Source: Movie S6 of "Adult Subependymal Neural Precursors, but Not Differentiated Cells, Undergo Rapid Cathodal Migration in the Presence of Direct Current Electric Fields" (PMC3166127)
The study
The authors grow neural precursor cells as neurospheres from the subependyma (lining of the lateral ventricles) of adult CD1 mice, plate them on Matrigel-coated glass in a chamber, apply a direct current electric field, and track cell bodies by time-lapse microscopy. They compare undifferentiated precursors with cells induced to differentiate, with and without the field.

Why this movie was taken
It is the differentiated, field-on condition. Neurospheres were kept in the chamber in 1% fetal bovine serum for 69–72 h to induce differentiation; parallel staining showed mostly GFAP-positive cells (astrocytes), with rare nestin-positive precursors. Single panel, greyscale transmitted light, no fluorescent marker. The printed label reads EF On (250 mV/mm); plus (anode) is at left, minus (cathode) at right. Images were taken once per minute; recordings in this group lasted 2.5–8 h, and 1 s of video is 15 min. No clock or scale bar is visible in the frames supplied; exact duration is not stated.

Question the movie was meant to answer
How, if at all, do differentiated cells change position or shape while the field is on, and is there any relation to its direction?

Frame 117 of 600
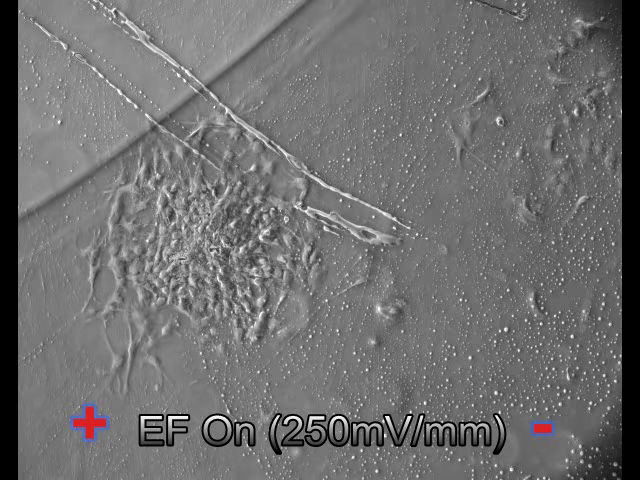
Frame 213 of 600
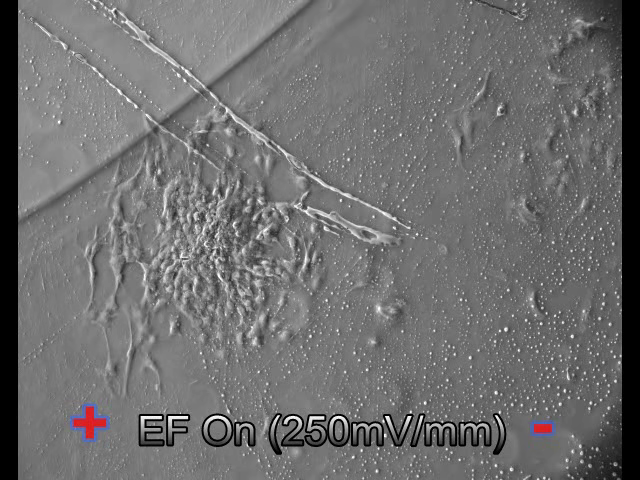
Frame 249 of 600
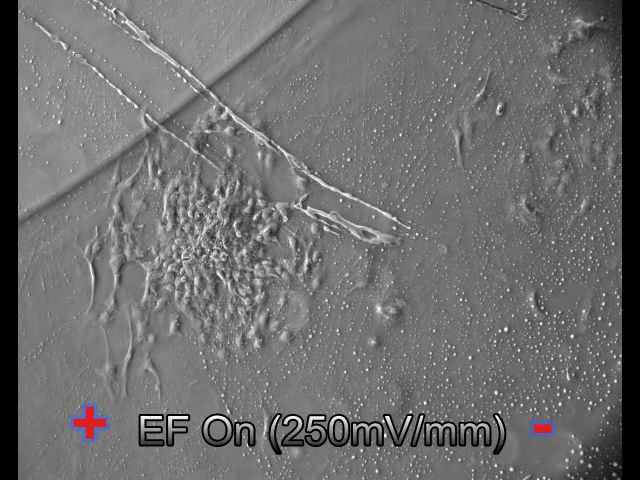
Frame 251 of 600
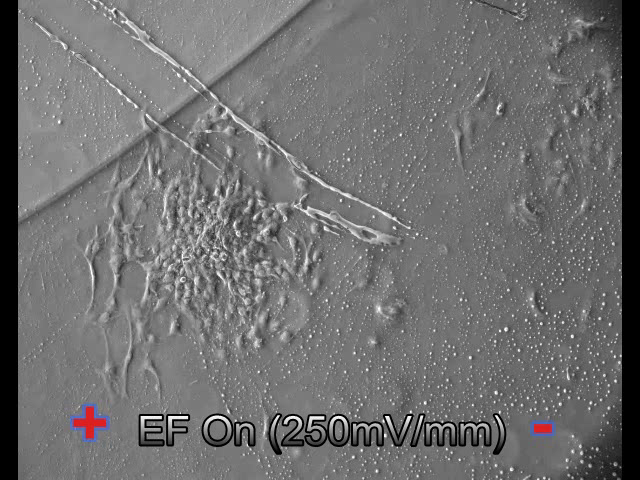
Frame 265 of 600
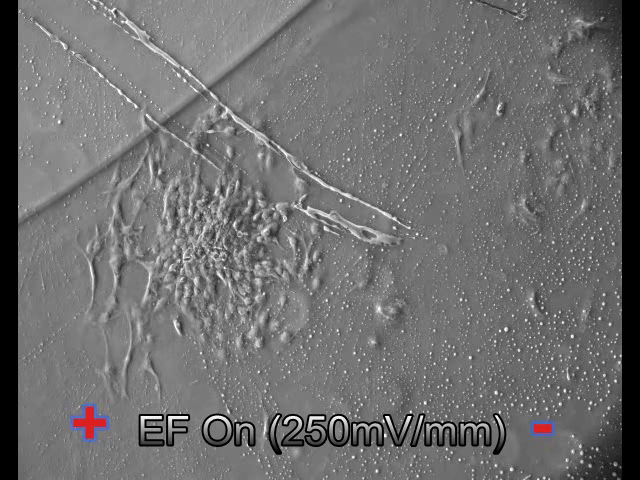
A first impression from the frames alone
Cells turn into spindles and cords lying mostly across the field without migrating along it. Seen: cells on the anode-side margin that begin branched and pointing several ways become long slender cords mostly across the anode-cathode axis by frames 213-249, more strongly by 419-599. Isolated cells toward the cathode also narrow into spindles of similar orientation, with no comparable displacement toward either electrode. Known: astrocytes and several other cell types can orient perpendicular to DC fields. Inference: differentiation may remove directed migration while leaving field-sensitive orientation, so sensing and steering could be separable. Agreement between colony cells and distant cells argues against colony tension as the only cause. Flow, substrate texture, the scratches and the directional shadow contrast remain rivals.

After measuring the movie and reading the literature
Astrocytes turn crosswise to field without migrating
In one filmed colony of brain-derived, astrocyte-like cells under a steady electric field, cells slowly pulled in their branches and stretched out at right angles to the field while hardly moving along it, an effect the authors already reported in their text and a stained image.

The test that would settle cause, rotating or reversing the field on differentiated cells, is not in this paper's movies, and only one movie shows this condition. What follows is one colony and its neighbours.

The cells do turn across the field. At first they are branched, with processes pointing several ways. Over hours, processes lying along the field are withdrawn and cells become slender spindles and cords nearly at right angles to it. The relief contrast could fake part of this, because its shear lies along the field and even static beads look perpendicular. I undid the shear, calibrated on the beads; their order fell to zero while cell order kept rising. By the end, 20 of 24 margin tiles, 39 of 42 colony tiles and 8 of 9 tiles over three isolated cells were clearly more perpendicular, against 2 of 24 bead tiles. The cluster at far right went against the claim that distant cells agree: 12 of 24 more, 5 of 24 less.

Net motion is small. By frame 591 mean displacement along the field was under 5 px in every region, whereas the same tracker found +41 px in undifferentiated Movie S1 over a shorter time. It is not zero: 126 of 778 colony points moved over 10 px toward the cathode.

Controls are supportive, not decisive. Perpendicular order did not rise in 2 of 2 no-field movies, but optics and colony form differ. Fig 3B, a fluorescent stain, is free of shadow bias and looks mainly perpendicular. Fig 4F, differentiated cells after less time on Matrigel, does not obviously look so.

The first reader's inference, that differentiation removes steering but leaves orientation, is untested. Precursors in S1 also become more perpendicular while migrating, and Fig S2C suggests the same, so orientation is not special to differentiated cells. But order rises in only 1 of 3 undifferentiated field-on movies; S5 is flat and S4 falls while the field is on. Mechanism was not examined.

The finding is not new. The paper states that differentiated cells, primarily astrocytes, aligned their processes perpendicular to the field, shows it in Fig 3B, and reports no directed migration in the same passage, citing this movie. Fig S3 prints this very colony. Perpendicular alignment is described for many cell types and cited for neural progenitors. What is left is a time course of orientation in one colony, so I score it low.

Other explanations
Relief-contrast bias: a real static offset (beads -0.59 raw), about 3% as cause of the trend. The trend survives correction and bead tiles do not follow it.
Colony tension or scratches: about 6% as sole cause, likely contributing to cords reaching the scratch. Against: 8 of 9 tiles over the isolated trio turn and scratches are oblique. For: the other distant group, the right-hand cluster, responds weakly.
Spontaneous elongation in serum over hours: about 6%. Against: one common axis in separate places, no trend in S7. Only one no-field differentiated movie, with a different colony form.
Substrate texture: about 3%. No vertical texture seen in the bead field; in S1 streaks run roughly along the field yet cells turn across it.
Flow: about 2%. Static attached beads test little; Methods describe perfusion only for separate cross-perfusion experiments.

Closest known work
Nearest: PMC3166127 (source, opened): same cells, same field, same perpendicular alignment without directed migration. Left as new: only an orientation time course in one colony.
PMC12193095 (opened): says many galvanotaxing cell types align long axes perpendicular to the field; differs in being a model of migrating cells.
PMC4466259 (opened): cites Ariza et al., NPCs at 437 V/m aligned perpendicular; differs in cell source, strength and outcome. Ariza itself not opened.
PMC4413998 (opened): differentiated NPCs do not migrate under biphasic stimulation; no alignment passage returned.
PMC344630 (tried, not in the open collection): title only, perpendicular orientation of amphibian neural crest cells.

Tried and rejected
Raw orientation as an absolute measure: rejected, beads read -0.59. Corner box reading -1.0: black frame edge, discarded. First optical-flow run returned nothing; lighter version used. Texture-mask centroids: too insensitive, they miss most S1 migration. Shear correction in S1, S2, S4, S5, S7 left background anisotropy; used as trends only. Claim that undifferentiated cells generally turn across the field: narrowed, since only S1 of 3 field-on movies rises. Decay after field off: S5 goes about -0.5 to -0.36, S4 shows no change; no claim.

